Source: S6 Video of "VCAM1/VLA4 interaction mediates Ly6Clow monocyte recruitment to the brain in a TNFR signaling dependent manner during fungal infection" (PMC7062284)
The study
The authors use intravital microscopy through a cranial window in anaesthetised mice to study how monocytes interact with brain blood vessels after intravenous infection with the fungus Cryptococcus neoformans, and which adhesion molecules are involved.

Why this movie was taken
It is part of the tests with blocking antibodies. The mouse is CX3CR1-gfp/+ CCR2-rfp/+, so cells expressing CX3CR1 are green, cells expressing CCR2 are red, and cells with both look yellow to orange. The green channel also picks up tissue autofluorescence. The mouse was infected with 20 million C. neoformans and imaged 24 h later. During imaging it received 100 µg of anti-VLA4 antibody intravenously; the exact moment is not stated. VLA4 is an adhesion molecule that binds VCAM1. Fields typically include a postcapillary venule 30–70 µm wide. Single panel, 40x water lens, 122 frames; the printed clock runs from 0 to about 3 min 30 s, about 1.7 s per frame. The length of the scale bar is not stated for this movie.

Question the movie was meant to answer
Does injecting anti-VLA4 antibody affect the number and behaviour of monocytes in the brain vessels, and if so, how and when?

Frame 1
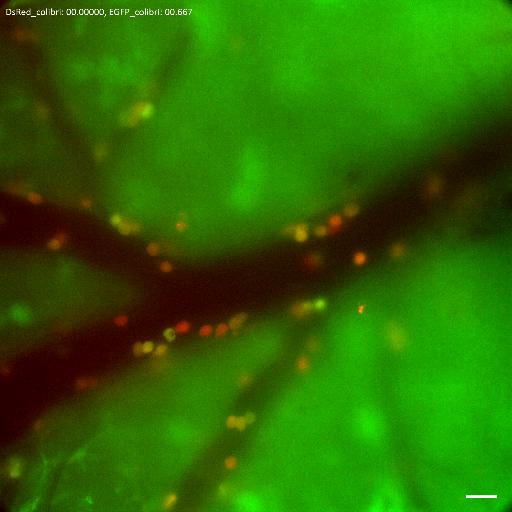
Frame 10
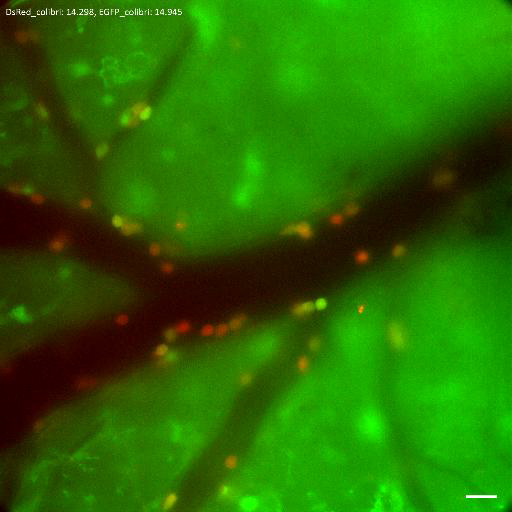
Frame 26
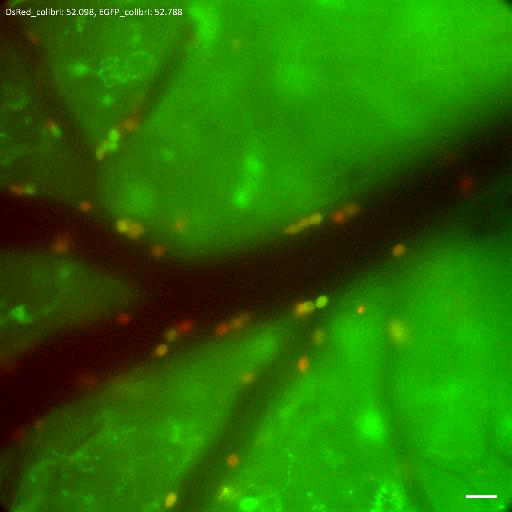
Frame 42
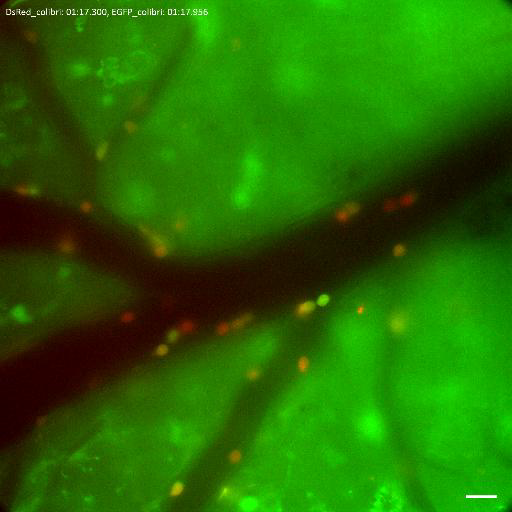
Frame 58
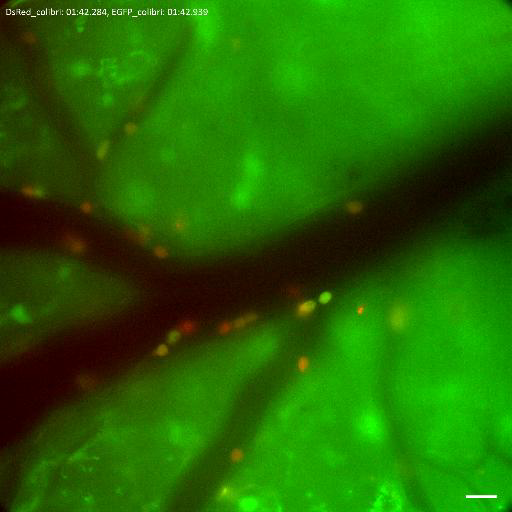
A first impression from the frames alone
A resistant CX3CR1-positive monocyte contains a persistent dark, reporter-excluding body, possibly an ingested yeast. Seen: whenever this cell is sharp (frames 1-7, 18, about 74-110) it looks like a ring or crescent around a dark area taking up a good part of the cell, while most neighbours look filled. It stays attached to the end of the in-focus sequence. Known: soluble GFP usually fills cytoplasm and nucleus, so a dark hole suggests a large vacuole, and monocytes can carry Cryptococcus. Inference: the cell may hold an unlabelled yeast, and cargo could alter adhesion. A nucleus with low signal, a folded shape or a defocus ring are alternatives.

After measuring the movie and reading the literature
One lasting monocyte has a dark internal spot
One white blood cell out of about a dozen that could be judged has a real dark spot while stuck to a mouse brain vein during antibody treatment, but the movie cannot show whether the spot is a swallowed fungus, an empty bubble or just the cell's shape, and cells without a spot stay stuck just as long.

Whether this cell holds a yeast cannot be tested here: no fungal label is shown, there is no z-stack, and too few naive cells are available. What can be tested is the ring, and it is real in one cell.

Followed over frames 1-110, the cell shows an off-centre dark area in GFP and RFP when it is sharp, and loses it when blurred. In registered averages the area falls to about half to 0.6 of the rim. Contrast increases with sharpness, so this is not a defocus ring. It is the only ring cell among 18 tracks with enough sharp frames, about 13 of which are clear cells. In red, 39 of its 61 sharp detections pass the threshold, against 3 of 319 elsewhere, all at one neighbour-edge site. Only one other clear cell was equally sharp, so 'most neighbours are filled' is less firmly tested than the counts suggest.

Several measurements go against a round inclusion. The automated score fails in green (median -0.01) because the green hole is an open crescent. Late in the movie the cell stays sharp, yet the red hole becomes shallow and moves to the edge and the green one nearly disappears. A vacuole turning with the cell or a fold changing shape would both do this. The hole is about 2.5-3.3 um on an inferred scale, while yeasts in the paper's figures look about 4-7 um; blur could account for part of this.

The paper's yeast-carrier movies cannot calibrate the idea, because green is clipped at the carrier cells. No ring monocyte was found in S1, S3 or S4, but only S4 offered many sharp detections. The low CCR2 reporter loosely fits the Ly6Clow subset that the paper names as carriers.

The suggestion that cargo makes the cell resist anti-VLA4 has no support: 11 of 39 early tracks reach frame 104 or later, and the other ten show no hole.

The nearest paper is the source itself, which shows adherent monocytes carrying labelled yeast (Fig 6, S7 Fig). Fig 3D shows this experiment but cannot resolve the cell. My commitment: vacuole or phagosome 50% (yeast 25%, empty 25%), fold or shape 40%, nucleus or optical 10%. If it is yeast, it is another example of the paper's own finding; if not, ordinary cell structure.

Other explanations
(1) Cup, fold, notch or uneven cell body, about 40%. For: open crescent in green; the hole drifts to the edge and fades while the cell stays sharp. Against: nearly closed ring in red at 73-84.
(2) Reporter-poor nucleus, about 5%. Against: soluble GFP enters nuclei (established knowledge); neighbours look filled.
(3) Defocus ring, about 2%. Against: strongest when sharpest.
(4) Compression or shadow of an overlying object, about 3%. For: chroma blocks are visible in red. Against: also in green, and recurs in separate focus episodes.
'Cargo makes it resist anti-VLA4': unsupported; 1 ring cell, while the other ten long tracks show no hole.

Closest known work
Nearest: PMC7062284 (source, opened in passages): adherent brain-venule monocytes carrying yeast, shown with labelled fungus. Left as new: only one unlabelled ring cell still attached during anti-VLA4, with cargo unproven.
PMC1988836 (opened in passages): macrophages in culture form large vacuoles (up to 10-15 um) after expelling Cryptococcus; relevant to the empty-vacuole rival, but much larger and in vitro.
PMC5285505 (opened in passages): yeast-loaded human monocytes cross endothelium in vitro, EM shows fungus and vacuole; no integrin blockade seen in the passages.
PMC4969284 (not opened, abstract only): review of intravital imaging of brain fungal infection.

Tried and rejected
Hole filling by reconstruction leaked through the open crescent and failed; replaced by a ray-based score, which finds the hole in red but not in green. First all-cell screen gave no output and was rerun. Half-depth area leaked in all but one red group. Defocus ring rejected. A second mottled cell at (145,110), frames 8-16, looks like two overlapping cells. Whether a labelled yeast dims GFP could not be tested: S9 green is saturated (36-64% of cell pixels above 250) and S10 is clipped. Five searches (the last badly worded) returned no title or abstract tying yeast cargo to anti-VLA4 resistance.

